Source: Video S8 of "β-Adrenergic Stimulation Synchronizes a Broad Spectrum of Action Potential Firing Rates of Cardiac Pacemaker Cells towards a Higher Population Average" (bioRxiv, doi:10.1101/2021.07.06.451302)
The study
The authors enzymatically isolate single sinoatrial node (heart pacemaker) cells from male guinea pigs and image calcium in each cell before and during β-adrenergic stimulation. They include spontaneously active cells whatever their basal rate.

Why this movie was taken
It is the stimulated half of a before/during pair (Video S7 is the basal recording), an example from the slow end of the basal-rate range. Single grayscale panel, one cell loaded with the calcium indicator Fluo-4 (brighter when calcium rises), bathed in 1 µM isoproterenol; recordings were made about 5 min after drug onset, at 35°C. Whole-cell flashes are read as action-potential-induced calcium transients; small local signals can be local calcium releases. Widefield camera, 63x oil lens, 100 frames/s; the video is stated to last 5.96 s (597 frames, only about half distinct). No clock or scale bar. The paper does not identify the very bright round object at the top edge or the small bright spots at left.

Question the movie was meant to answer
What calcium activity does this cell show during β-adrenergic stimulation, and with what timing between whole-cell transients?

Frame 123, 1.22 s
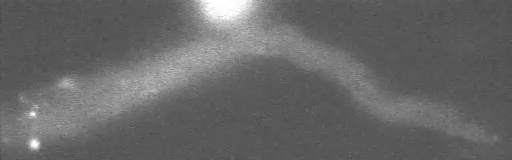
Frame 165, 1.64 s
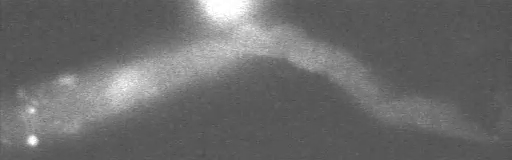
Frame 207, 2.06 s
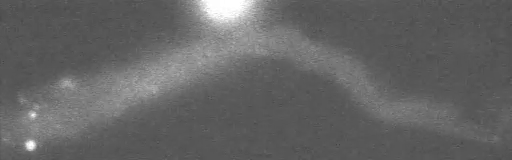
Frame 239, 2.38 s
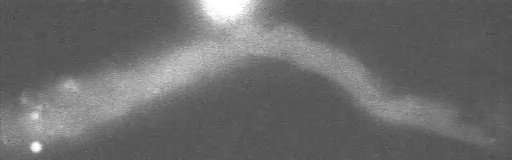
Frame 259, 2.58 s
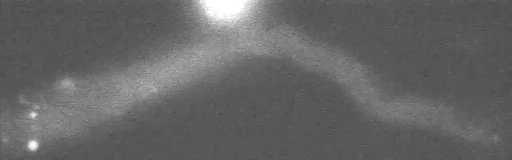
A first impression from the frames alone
The regional calcium pattern seems to invert from before the flash to its decay. Seen: before the flashes calcium is highest partway along the broader arm and at the bend (0.28, 1.64, 4.08, 5.42 s), with the far portion and tapering tip dim. During early decay (1.02 s clearly, also 1.70, 2.96, 3.57 and 4.20 s) the far portion and/or tapering arm is as bright as or brighter than the middle and bend, although the tapering arm is dimmer in diastole. Inference: zones that release early may partly empty their stores or leave ryanodine receptors refractory, giving a smaller or earlier-ending action-potential transient there, while late zones release from full stores. Alternatives: later activation alone, slower removal in the ends, or thickening of the shortened ends. The notes describe the favoured early sites but not this reversal.

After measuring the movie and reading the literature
Early-releasing pacemaker-cell patches may flash more weakly
In one stimulated pacemaker cell, the dim far end becomes brighter than the middle for under a tenth of a second after all nine flashes, and patches that released calcium just before a flash tended to flash more weakly, a link also found in two of three other stimulated cells but opposite in the third.

Limits first. The cause was not tested: no recording measures store content or receptor state, blocks contraction or is free of clipping. One of the three other stimulated cells gives the opposite result.

A pacemaker cell often releases calcium locally just before it fires. In this isoproterenol-treated cell those releases are strongest partway along the broad arm and at the bend. The first reader saw these early zones lose their lead as the flash decays.

That is real. The far end of the broad arm is dimmer than the middle before 9 of 9 flashes and brighter about 60 ms after 9 of 9 peaks; the order returns by about 120 ms. The tapering arm passes the bend in 6 of 9 and never passes the middle. Early zones rise first and fall first. The broad arm clips at the peak, but the inversion outlasts clipping.

Part of this is how the cell is built. Before the drug, the middle already shows a smaller relative flash than the ends. Yet then the cell lights up almost together and its middle decays last, so the decay order reverses with the drug.

Beat-to-beat variation separates place from history. Comparing each position with itself, more calcium just before a flash goes with a lower peak and less calcium afterwards (rho about -0.4). At the 11 strongest early sites the peak was lower in 10, though clearly so in only 6. The link recurs in S2 and S6, so it holds in 3 of 4 stimulated cells; S4 is opposite, with heavy clipping and no evident early waves, and basal S1 shows none.

Several measurements go against a simple reading. My first, earlier window found nothing over the whole cell, or the opposite sign with summed intensity. Summed intensity shows no whole-cell peak link later either, and is related to the next beat. Within the releasing zone, places that release more on average do not flash less. In S2 decay is not clearly affected and one control comparison is not clean.

Contraction shortens the cell by roughly 7-8%, too little on average. Later activation contributes.

The best reading is that an early release leaves the place partly spent, by store depletion or refractory channels. This is inference: about 65% for the beat-to-beat link, 40% for the steady inversion. The paper plots whole-cell traces and pooled release statistics only. The nearest paper opened, PMC3695077, describes the reverse order, release recovering after a beat. What remains new is modest: the same-place flash after a release.

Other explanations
1. Fixed regional differences (thickness, possible nucleus, out-of-focus light, different release machinery): basal S7 peak/F0 is 2.4-2.5 in the middle and 4.1-4.4 in the far taper. Explains much of the amplitude contrast, not the same-position beat-to-beat link. 45% as main cause of the steady inversion.
2. Later activation alone: ends rise about 1 to 1.5 frames later and fall about 1.3 to 2 later, so it contributes to the inversion. It does not by itself lower the peak, and the link survives local alignment. 20% as sufficient.
3. Thickening of shortened ends: landmarks move about 17 px over 220-250 px, roughly 7-8%, against an end/middle ratio change from about 0.7 to about 1.1. Local strain may be larger and no contraction-blocked recording exists. 10%.
4. Clipping: compresses peaks, and the inversion persists after it ends. 5%.
5. Slower removal in the ends: in basal S7 the far taper clears fastest, but the drug could change this. 10%.

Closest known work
Nearest opened: PMC3695077 (passages), rabbit pacemaker cells imaged in 2D. Same: the action potential empties the store and interrupts local releases until refilling; late releases merge into the transient. Different: that is the opposite order (flash then release); the passages read do not measure the local flash after a release. What is left as new is only that same-place, same-beat measurement.
PMC5796647 (opened): ventricular release sites are refractory after activation; different cell and sequence.
PMC11592670 (passages): pacemaker-cell model with refractory release units and store depletion; mechanism assumed, this relation not seen in the passages.
PMC5612473 and PMC8063038: keyword search only, no match. PMC6928245: Purkinje model, not the same. PMC8391682: published version of the source, not opened. That spontaneous release weakens the next transient in ventricular cells is established knowledge, not checked here.

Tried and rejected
The first test (window -14 to -5) gave no whole-cell core relation (peak rho -0.02, +4 to +7 signal +0.08), and column sum gave the opposite sign (peak +0.30, p 0.018; later +0.32, p 0.0065); only the middle was negative. It included tip bins with poor tracking. After removing them, three windows gave negative peak correlations, but the later signal was not significant for the earliest window (-0.16, p 0.15). Window and range were therefore chosen after seeing the kymographs. The S2 rho of -0.75 used a range (x 120-385) also chosen afterwards; the whole-cell value is -0.42, and S2 is 2.4% clipped at peak. In basal S1 rho was -0.09 (n.s.); S4 was +0.50. S6 has four beats (24 permutations). Bead tracking fails in beats 290 and 547; it affects only x <250. Tests that cannot be run here: unclipped raw data, blocked contraction, store-content or ratiometric measurement.

